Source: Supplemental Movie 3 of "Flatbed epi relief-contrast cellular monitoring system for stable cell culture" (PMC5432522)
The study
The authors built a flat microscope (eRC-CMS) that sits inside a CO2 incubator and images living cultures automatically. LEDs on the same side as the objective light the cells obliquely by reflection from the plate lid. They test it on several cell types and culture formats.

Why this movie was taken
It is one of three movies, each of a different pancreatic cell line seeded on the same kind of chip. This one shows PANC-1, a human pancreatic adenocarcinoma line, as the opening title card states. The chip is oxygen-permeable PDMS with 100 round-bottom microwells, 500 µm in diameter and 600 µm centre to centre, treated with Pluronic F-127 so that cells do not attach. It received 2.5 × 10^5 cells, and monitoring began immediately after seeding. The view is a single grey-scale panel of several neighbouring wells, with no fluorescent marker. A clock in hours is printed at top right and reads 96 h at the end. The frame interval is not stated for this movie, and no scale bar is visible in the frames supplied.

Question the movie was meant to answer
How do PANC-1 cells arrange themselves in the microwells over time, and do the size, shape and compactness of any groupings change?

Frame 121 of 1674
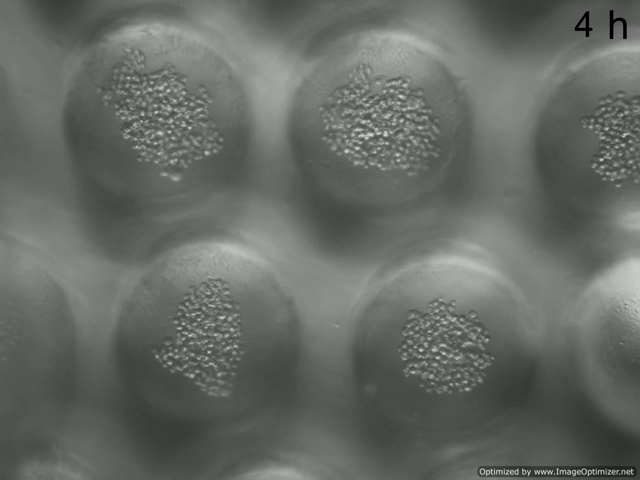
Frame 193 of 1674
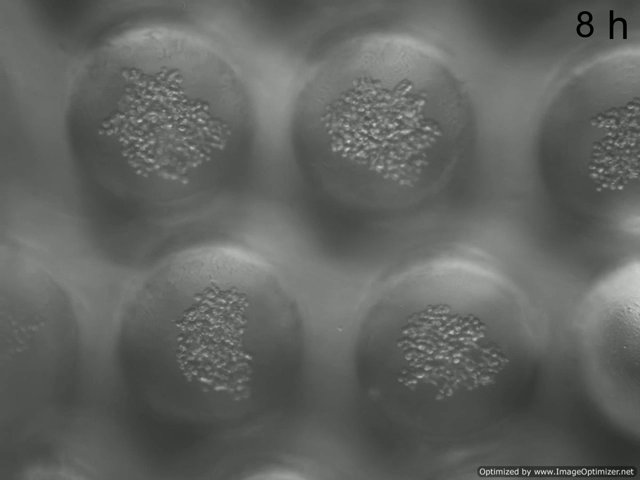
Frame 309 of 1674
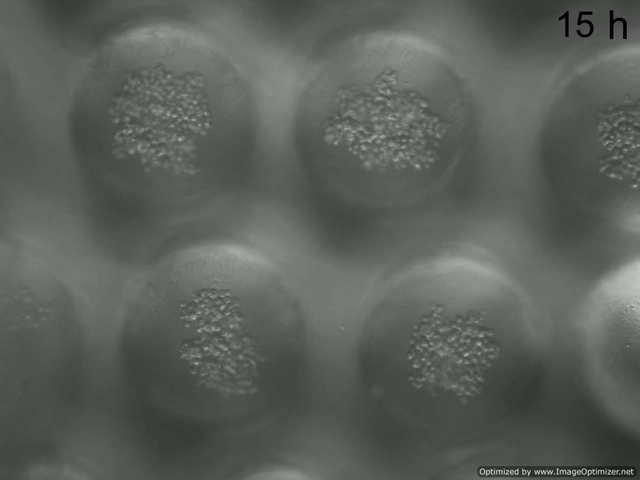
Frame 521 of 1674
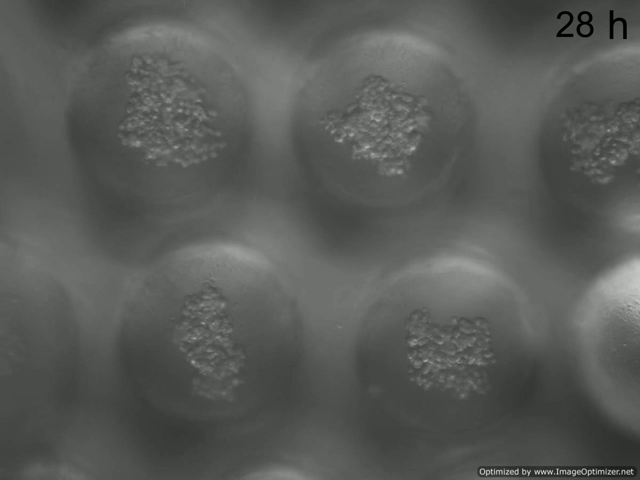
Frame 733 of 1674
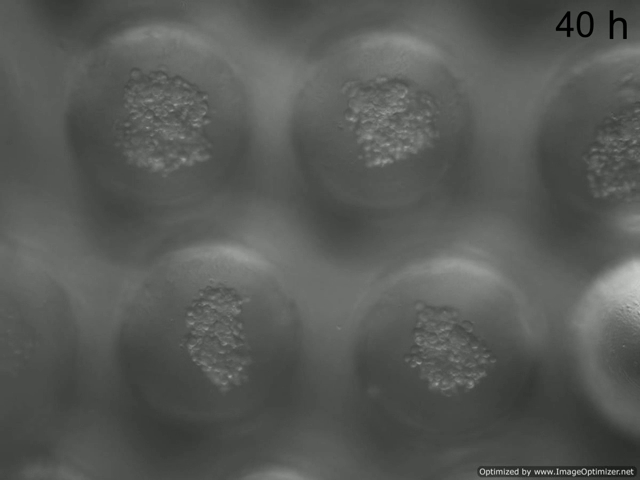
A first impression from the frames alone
An aggregate that gains a side clump at about 3 h keeps one elongated axis to 96 h, as if it remembered its assembly. Seen: the bed is round at 0 h, has a flap at 3-4 h, and is oblong by 8 h. It then stays a spindle or column to 96 h. Its long axis tilts to either side around 11 h and 23-28 h but never turns fully or randomises, and a curled tail at 48-56 h is drawn in without rounding the body. Established: a fluid-like tissue under surface tension should relax toward a round outline, and a round-bottom well has no preferred axis in the plane. Inference: the early irregular merger may have been fixed by near-jammed cells, by matrix, or by anchorage to the wall. The neighbouring aggregates reshape far more, so this could be a solid-like state within the same cell line.

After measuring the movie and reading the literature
One cell clump stays long for four days
One of four pancreatic cancer cell clumps was already lengthening before extra cells joined it and kept nearly the same long direction for about 90 hours while its width changed, but why it did so is untested.

The elongated aggregate is real in one of four whole PANC-1 wells, but its cause is untested and the merger story is only partly right. In the lower-left well the settled bed is round at 0 h (aspect ratio 1.06). At about 2.7 h a clump enters in one kept step and visible area jumps by 37%. From 6 to 96 h the median aspect ratio is 1.64 and the axis stays within about 23 degrees of image vertical. Axis autocorrelation at 48 h is 0.84, against -0.19 to 0.42 in the other three wells.

Elongation began before the clump: the bed was at 1.24-1.30 by 1.5-2.6 h. The clump then lengthened it and turned its axis by about 22 degrees, so it contributed. The upper-left well also received cells at about 3 h, was stretched to about 1.4, and fell to 1.11 by 12-24 h. It is an unequal control, since it gained 8% area, not 37%. The lower-right aggregate reached about 1.4 at 60-72 h with no clump seen in the frames I viewed. These weaken memory of the merger without refuting it.

The shape is not frozen. Aspect ratio climbs to about 1.9 at 24-36 h as the body narrows, then falls to about 1.4 as it widens at near-constant length; loose side cells soften the final value. Its texture changes more slowly than its neighbours' at 1.6 h lag (0.61 against 0.36-0.45), and correlation is 0.37 at 5.3 h. Without a noise floor this suggests, but does not show, rearrangement.

I infer slow, incomplete relaxation of an early asymmetric, weakly cohesive aggregate (about 45%). Results against this: the upper-left well was also elongated early (1.20-1.25) and relaxed, elongation rose until 35 h, and length never shortened. MIN6 aggregates round up on the same chip design, although their masks carry a halo. The main rival is anchorage or a shared well cue: the top edge is unusually still (SD 2.1 px against 3.6-4.2) beside a fixed speck, and three of four aggregates end near vertical. Visible gaps to the speck weaken this but do not exclude it.

The paper reports loose aggregates and plots only mean diameter. Weak aggregation of PANC-1 is published (PMC3769301), and departures from liquid-drop behaviour are known in other cells (PMC7387529). What is left is one long-lived axis in one well. More wells, tracked from before any merger, and a side view are needed.

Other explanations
Local anchorage or a shared well cue (about 30%). For: LL's top edge is unusually still (SD 2.1 px against 3.6-4.2 in the other PANC-1 wells) beside a persistent wall speck near x 211, y 280; length stays constant while width changes; LL, LR and TL all end within about 20 deg of vertical. Against: visible gaps to the speck at frames 310, 385 and 577, and the speck is not seen to be pulled; the round 0 h bed argues against a grossly oval bottom. Gap and adhesion were not tracked; not excluded. Memory of the merger (about 15%). For: the clump added 37% area, raised AR and turned the axis towards its final direction, and the only well with a large clump is the only one locked. Against: elongation preceded it; TL's late cells relaxed. But TL is an unequal control (+8% area, not +37%), so this rival is weakened, not refuted. LR reached about 1.4 at 60-72 h with no clump seen in the frames viewed or in its area trace to 8.6 h. Oblique view or measurement bias (about 10%): MIN6 gives AR 1.03-1.10, but its masks carry a halo that biases AR towards 1, and MIN6 well C shows static texture can mimic a locked axis; direct views of LL make bias unlikely as the whole cause. A flat or tilted body cannot be tested without a side view.

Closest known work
Nearest: PMC3769301 (opened, passages): PANC-1 in concave PDMS microwells; weakly aggregating, loose in U-bottom plates but stable rough spheres within 5 days; same line and format, no axis tracking in the passages read. Left as new: only the tracked axis of one well. PMC8358442 (opened, passages): dysmorphic ovarian cancer clusters that allow cell movement and coalesce, later stabilised by basement membrane; similar non-round clusters, other cells. PMC7387529 (opened, passages): spheroid fusion departs from the liquid-drop model, possibly through matrix and migration; other cells, deliberate pairs. PMC6023212 (opened, passages): automated roundness and axis-length tracking in microwells; method only. PMC5400613 (opened, passages): loose against compact HCC spheroids. PMC9468677 (opened, passages): surface tension sets the shape of viscoelastic aggregates. Nine searches of openly licensed titles and abstracts found no report of one aggregate's axis persisting as here.

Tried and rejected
Not run (call budget nearly spent): noise floor for the texture correlation, gap to the speck over time, overlays of the final MIN6-m9 masks. First segmentation used wrong well centres; corrected. MIN6 well C's apparent locked elongation (AR 1.24) is a mask caught on wall texture and was discarded; LL was therefore rechecked with an eroded, opened mask that leaves out the speck. The debris correlation in a check used a patch below the speck and is not used. A check returned no output; rerun as a check. Grossly oval well rejected as sole cause by the round 0 h bed. Stage drift is a few pixels (up to about 6), below the change in shape. My first draft called TL a natural control and gave ten searches; TL is unequal and the searches were nine.

